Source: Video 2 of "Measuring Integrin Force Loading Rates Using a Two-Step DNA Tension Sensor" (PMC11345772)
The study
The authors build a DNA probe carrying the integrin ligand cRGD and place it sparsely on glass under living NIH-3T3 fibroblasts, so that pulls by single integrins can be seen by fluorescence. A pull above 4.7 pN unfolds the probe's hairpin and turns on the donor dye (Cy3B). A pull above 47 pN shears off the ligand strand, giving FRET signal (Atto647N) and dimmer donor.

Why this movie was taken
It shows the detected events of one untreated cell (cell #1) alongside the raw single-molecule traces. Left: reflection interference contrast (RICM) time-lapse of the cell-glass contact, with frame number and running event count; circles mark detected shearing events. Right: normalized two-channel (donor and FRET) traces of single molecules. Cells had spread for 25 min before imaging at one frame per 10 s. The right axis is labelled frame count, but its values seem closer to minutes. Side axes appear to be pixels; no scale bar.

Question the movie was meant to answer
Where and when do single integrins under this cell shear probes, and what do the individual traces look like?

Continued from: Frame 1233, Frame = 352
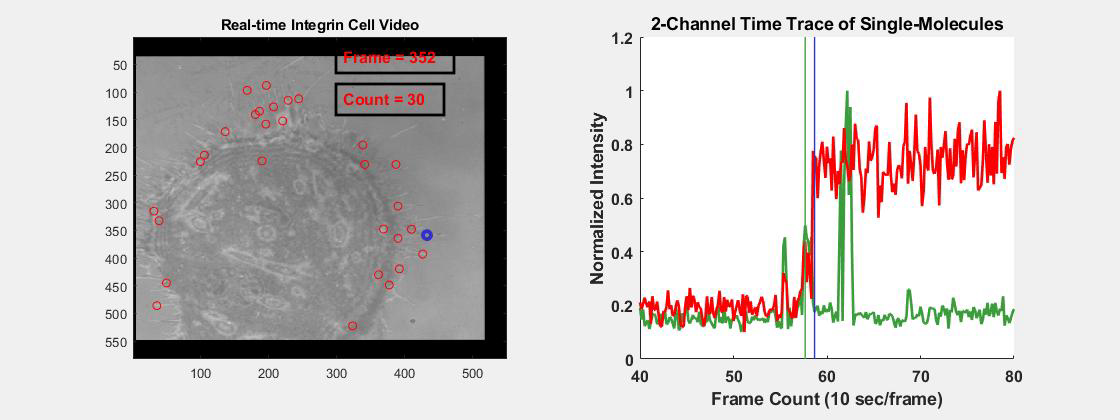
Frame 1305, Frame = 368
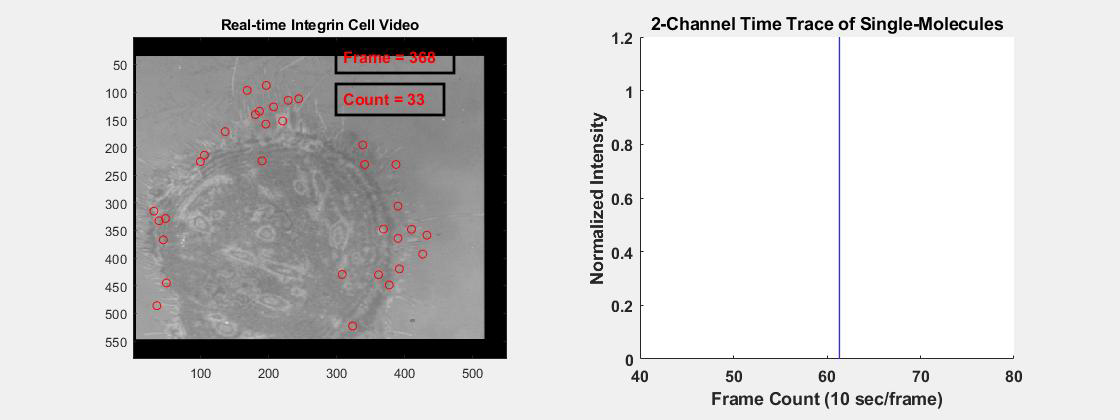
Integrin linkages shear three more probes in under 3 minutes, at frames 358, 365 and 366, for a count of 33, so the preceding lull was probably chance rather than fading traction. Two sites cluster with earlier ones on the flank opposite the tapered protrusion. The other lies inside the dense footprint, behind the concentric bands: a second interior event, which makes a misassigned first one less likely. Adhesions inside the margin probably do sometimes carry high force, though rarely.

The first two hairpins opened about 1.4 and 1.2 min before shearing, roughly 0.5 and 0.6 pN/s if loading was continuous. The third opened 8 min before, but its Cy3B repeatedly collapses without FRET gain, as expected if the pull lapsed and the hairpin refolded. Only the last 3.4 min look sustained, giving about 0.2 pN/s rather than 0.09. Its Cy3B also bursts after shearing without matching FRET loss, so a neighbouring probe may contribute to this flicker. The footprint barely changes.

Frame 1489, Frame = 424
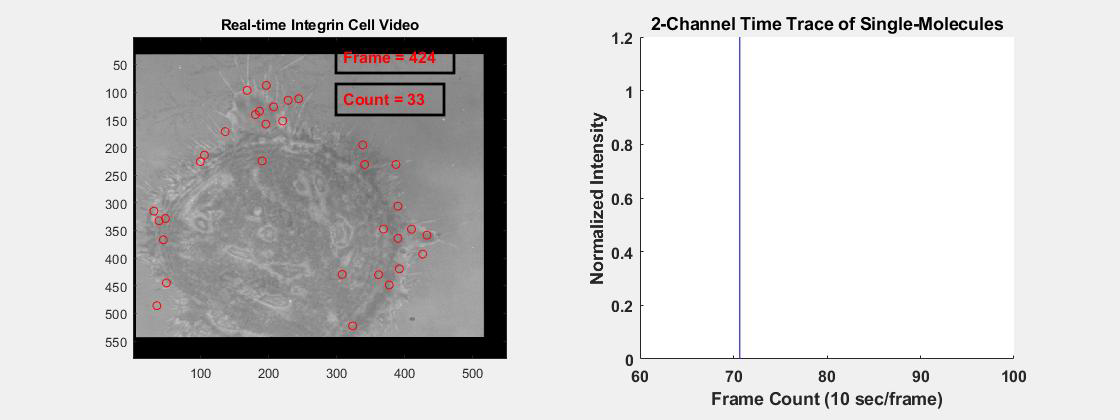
No integrin linkage is detected shearing its probe over these 9.3 minutes, the longest quiet stretch so far, so the count stays at 33. At the pace since frame 143, about one event every 1.4 min, six or seven were expected, so unlike the earlier gaps chance alone is an unlikely explanation. The cell has not stopped pulling, nor has it run out of probes: a companion count of this same cell logs 104 hairpins that open and close again here, about 11 per minute against 14 in the busy period, mostly around the margin. What drops most is the share of pulls that reach 47 pN, so bonds are probably letting go sooner or being pulled less hard. Bleached FRET acceptors could still hide some shearing, because opening is read from Cy3B alone.

The cell does not look as if it is detaching. Its broad footprint, the concentric bands behind the flank and the raised interior patches all persist, so adhesion and peripheral actin probably remain in place. Where the upper lobe had withdrawn, long thin fibres still reach out and bright wisps of membrane appear among them, which would fit retraction fibres along which raised membrane ruffles back out.

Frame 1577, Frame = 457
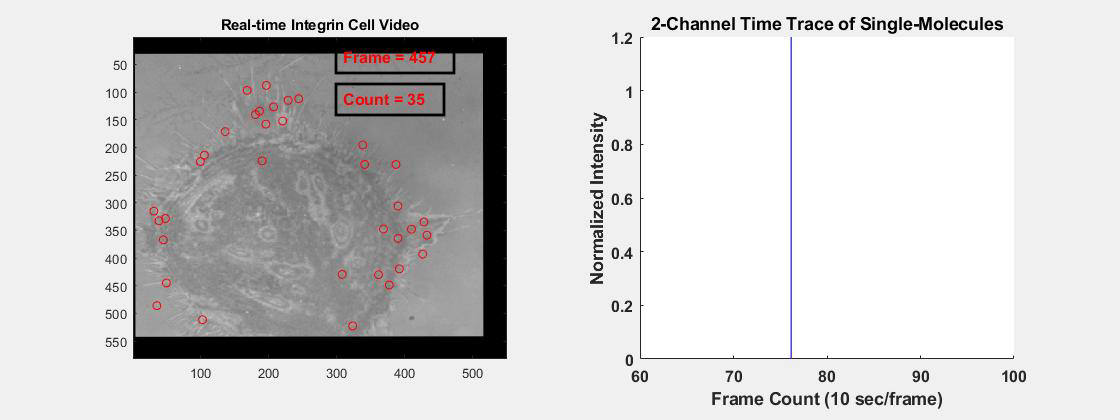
Integrins have sheared two more probes, near frames 426 and 429, bringing the count to 35, so the long silence was not a complete loss of high traction or of usable probes. The cell then goes quiet again for about 4.7 min. Two events in nearly 15 min, where the earlier pace predicts about ten, still point to fewer detectable strong pulls. Reversible openings, counted in a companion recording of this cell, keep up at about 12 per minute, so weaker pulls remain common and probes remain available.

One site is among the fibres of the tapered margin, and the other low on the opposite flank, away from earlier clusters. Both probes went from hairpin opening to shearing in about 0.5 min or less, averaging at least 1.4 pN/s, as fast as the quickest earlier events, though 10 s sampling makes this rough. Rarer shearing therefore need not mean slower loading.

The first trace later loses both signals together, fitting donor bleaching or probe loss. The second is less clean: its slow FRET climb suggests added signal from neighbours. Around the first site the margin now pushes outward again into a pointed protrusion with bright edges, drawn out along a long fibre, so membrane probably advances there between anchored fibres.

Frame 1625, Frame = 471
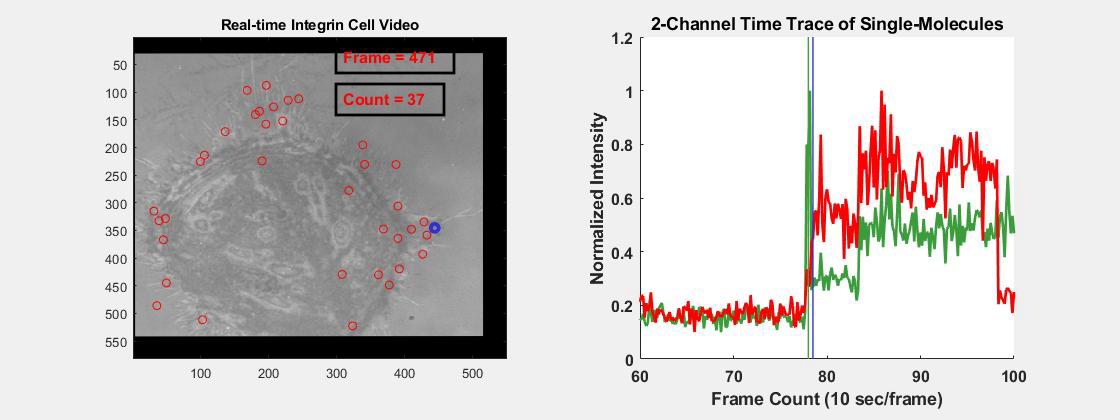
An integrin at the tapered protrusion has sheared its probe near frame 471, at the outermost site there. The pointed protrusion has just drawn back over the preceding two minutes, leaving a long straight fibre and the probe site at or beyond its edge. Both signals were at baseline until Cy3B spiked and FRET took over within about 0.5 min, averaging at least 1.4 pN/s, about as fast as the previous two. Anchors left as the margin retracts therefore evidently still carry high force, probably because actomyosin pulls the withdrawing edge against them.

The other new count, at frame 460, lies inside the footprint and is doubtful. Its probe already showed FRET for over 15 min; then FRET dipped briefly as Cy3B spiked, and returned. That fits acceptor blinking on an already sheared probe better than a fresh pull, so the total of 37 does not clearly show traction recovering.

In both plotted traces the signals step together near 83.5 min, one down and one up. The two preceding probes show no such step at that time, so a field-wide imaging shift is unlikely; donor bleaching at one site and a neighbouring probe lighting up at the other could coincide by chance. The broad footprint persists.

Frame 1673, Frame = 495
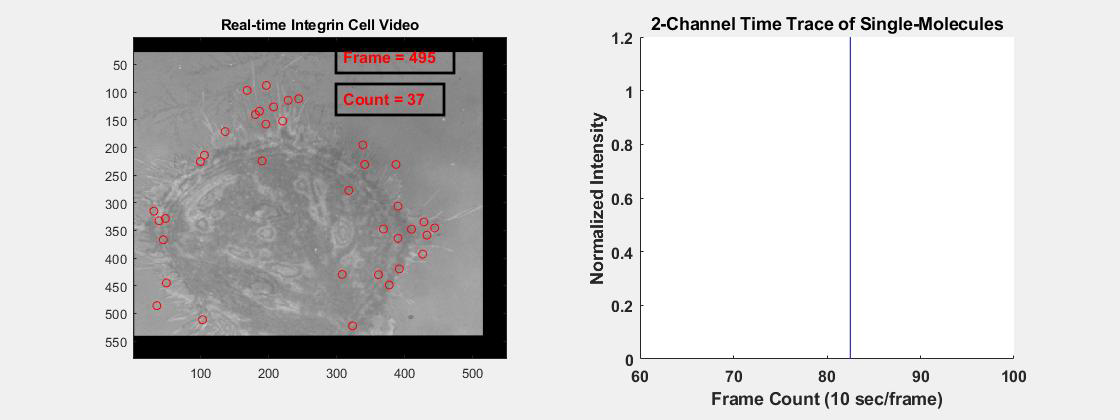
No integrin linkage is detected shearing its probe over these 4 minutes, so the count stays at 37. Since frame 368 this cell has shown only three convincing events in about 21 minutes, roughly one every 7 minutes, where the earlier busy pace predicts about fifteen. The present gap is ordinary at that slower rate. Pulls below 47 pN have not fallen with it: a companion count of this same cell logs 53 reversible openings here, about 13 per minute and close to the busy period. A general shortage of openable probes is therefore unlikely, and most integrin bonds seem to let go, or to be pulled too weakly, before the ligand strand shears. Loss of FRET acceptors remains possible.

The fibroblast is not visibly detaching or rounding up. Its broad close contact, the curved bands behind the margin, the raised interior patches and the thin fibres beyond the upper lobe and tapered protrusion all persist. Adhesion is therefore being maintained, probably by many integrin bonds that each carry less than the shearing force or sit where no probe can report them.

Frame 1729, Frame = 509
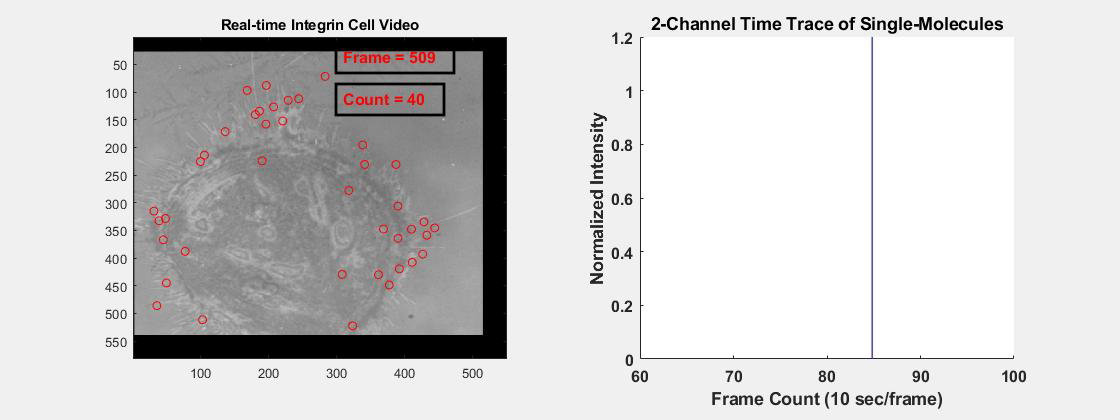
Integrins shear three more probes in just over two minutes, at frames 498, 502 and 508, for a count of 40. The slower pace predicts fewer than one, so strong pulls can still come in a burst and usable probes remain, though one burst does not show that the busy pace is back.

The sites are far apart: beyond the upper lobe's fibres, just below the tapered protrusion, and near the rim of the opposite flank. All three hairpins opened within about 30 s, which might suggest a cell-wide contraction. A companion count of this cell's reversible openings shows no matching burst, staying near its usual 10 to 14 per minute around that moment, so coincidence is more likely. The first site lies on glass where no fibre clearly reaches it, so that event is less secure even though its trace is clean.

From opening to shearing took about 0.3, 0.9 and 2.4 min, roughly 2.5, 0.8 and 0.3 pN/s if loading was continuous, so local clutches probably differed; the fastest spans only about two images. The second's Cy3B drops out briefly, perhaps as the hairpin refolded. The third is less certain, because its FRET fades and returns without matching Cy3B changes. The footprint broadly persists.

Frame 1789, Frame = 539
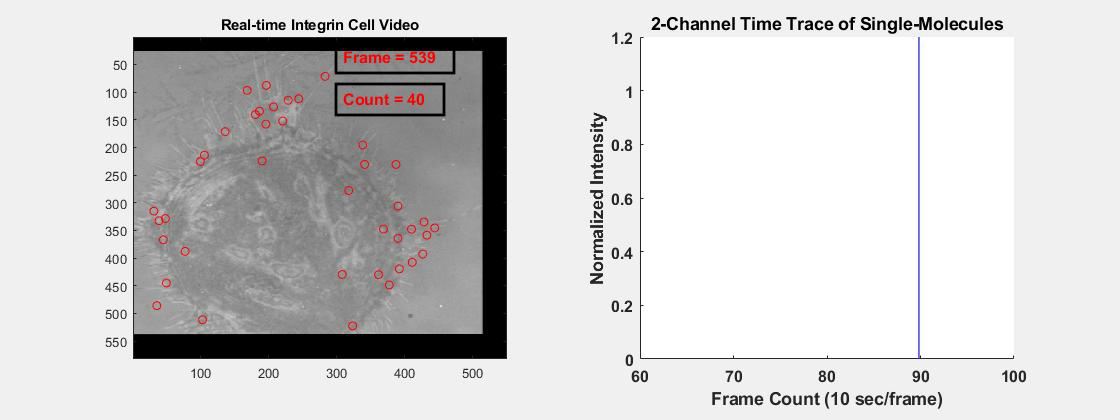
Integrin linkages again go without a detected shearing, this time for 5 minutes, so the count stays at 40 and the three closely spaced pulls before this gap did not restore the earlier busy pace. Since frame 368 there have been six convincing events in about 28 minutes, where the busy pace predicts about twenty. At this lower average, a 5-minute gap would occur by chance roughly one time in three, so it does not show a further drop. The recent events do come in small groups, which would suit intermittent contraction, but they are too few to establish it.

Integrins still pull on probes: a companion count of this same cell logs 41 reversible openings here, about 8 per minute. That is somewhat below the earlier 10 to 14, so engagement or available probes may now be declining as well, but by much less than the shearing has.

The fibroblast keeps its footprint, the bands behind its margin and its radiating fibres. The raised patches in its lower interior change shape, probably as close contacts rearrange between them. Adhesion is thus maintained while strong single-integrin pulls stay undetected.

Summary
The fibroblast grips cRGD probes through integrins, which, as known from other work, link to actin that pulls them inward. Each bond may slip, let go or bear enough load to open the hairpin (4.7 pN) and then shear the ligand strand (47 pN). After 25 min of spreading, the cell already had a broad adhesive footprint. Over about 90 min (539 frames), 40 shearing events were registered: 7 by frame 143 (24 min), 33 by frame 368 (61 min), then only 7 more, one of them doubtful. A companion count of the same cell logs about 876 hairpins that opened and closed without shearing, so most pulls let go early. Meanwhile the cell remodelled its edge: an upper lobe grew to about frame 300 and lost its close contact by 352, and a tapered protrusion grew to about 209, withdrew by about 250 and briefly re-formed at 457. Concentric bands, probably actin arcs, lay behind the margin. Delays from hairpin opening to shearing ran from under 0.5 to about 5 min (8 in one interrupted case), median about 1.5 min, or 0.45 pN/s if loading was continuous. That is slower than the 1.3 pN/s median reported for this probe and at the low end of the 0.5–4 pN/s range from DNA sensors [PMC11950791]. The broad footprint persisted, so adhesion outlasted the busy period of strong pulls.

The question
The movie answers it partly. Where is fairly clear: integrins sheared probes mostly at or just beyond the margin, clustering at the upper lobe, the tapered protrusion and the opposite flank (frames 116, 282, 424, 539). Few interior sites appeared, from frame 289 onward, and the one at frame 460 is doubtful. When is clear for detected events only, since sparse probes miss most pulls. The traces typically show Cy3B rising at hairpin opening, then dropping as FRET rises at shearing (frames 21, 95, 282). Others contain flicker, blinking, bleaching or neighbouring probes, and two pairs of simultaneous events (frames 178, 289) show only one trace each.

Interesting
1. Shear sites cluster where the margin first advances and later withdraws, and some probes shear among thin fibres after it has gone (frames 282, 352, 471). The fibres there are probably retraction fibres passing on actomyosin tension; elsewhere they may be filopodia. The location is fairly sure, the fibre type less so. Test: image actin and myosin X alongside the probes, and inhibit myosin II or formins.

2. Cy3B bursts before sustained opening in several traces (frames 42, 169, 269, 289, 300), perhaps pulls that let go before shearing. Confidence is moderate, because dyes blink. Test: image faster, use probes that cannot unfold as a blinking control, and activate integrins with Mn²⁺ to see whether bursts become rarer.

3. Detected shearing fell about threefold after frame 368 while reversible openings fell only by about a quarter, and some late bonds loaded quickly (frames 426, 471, 498). Running out of probes therefore cannot explain most of the drop; bonds that let go sooner, weaker pulling or bleached acceptors could. Few shearing events, and one cell, leave this uncertain. Test: check acceptors by direct excitation over time, start imaging later after plating, and measure traction in parallel in more cells.

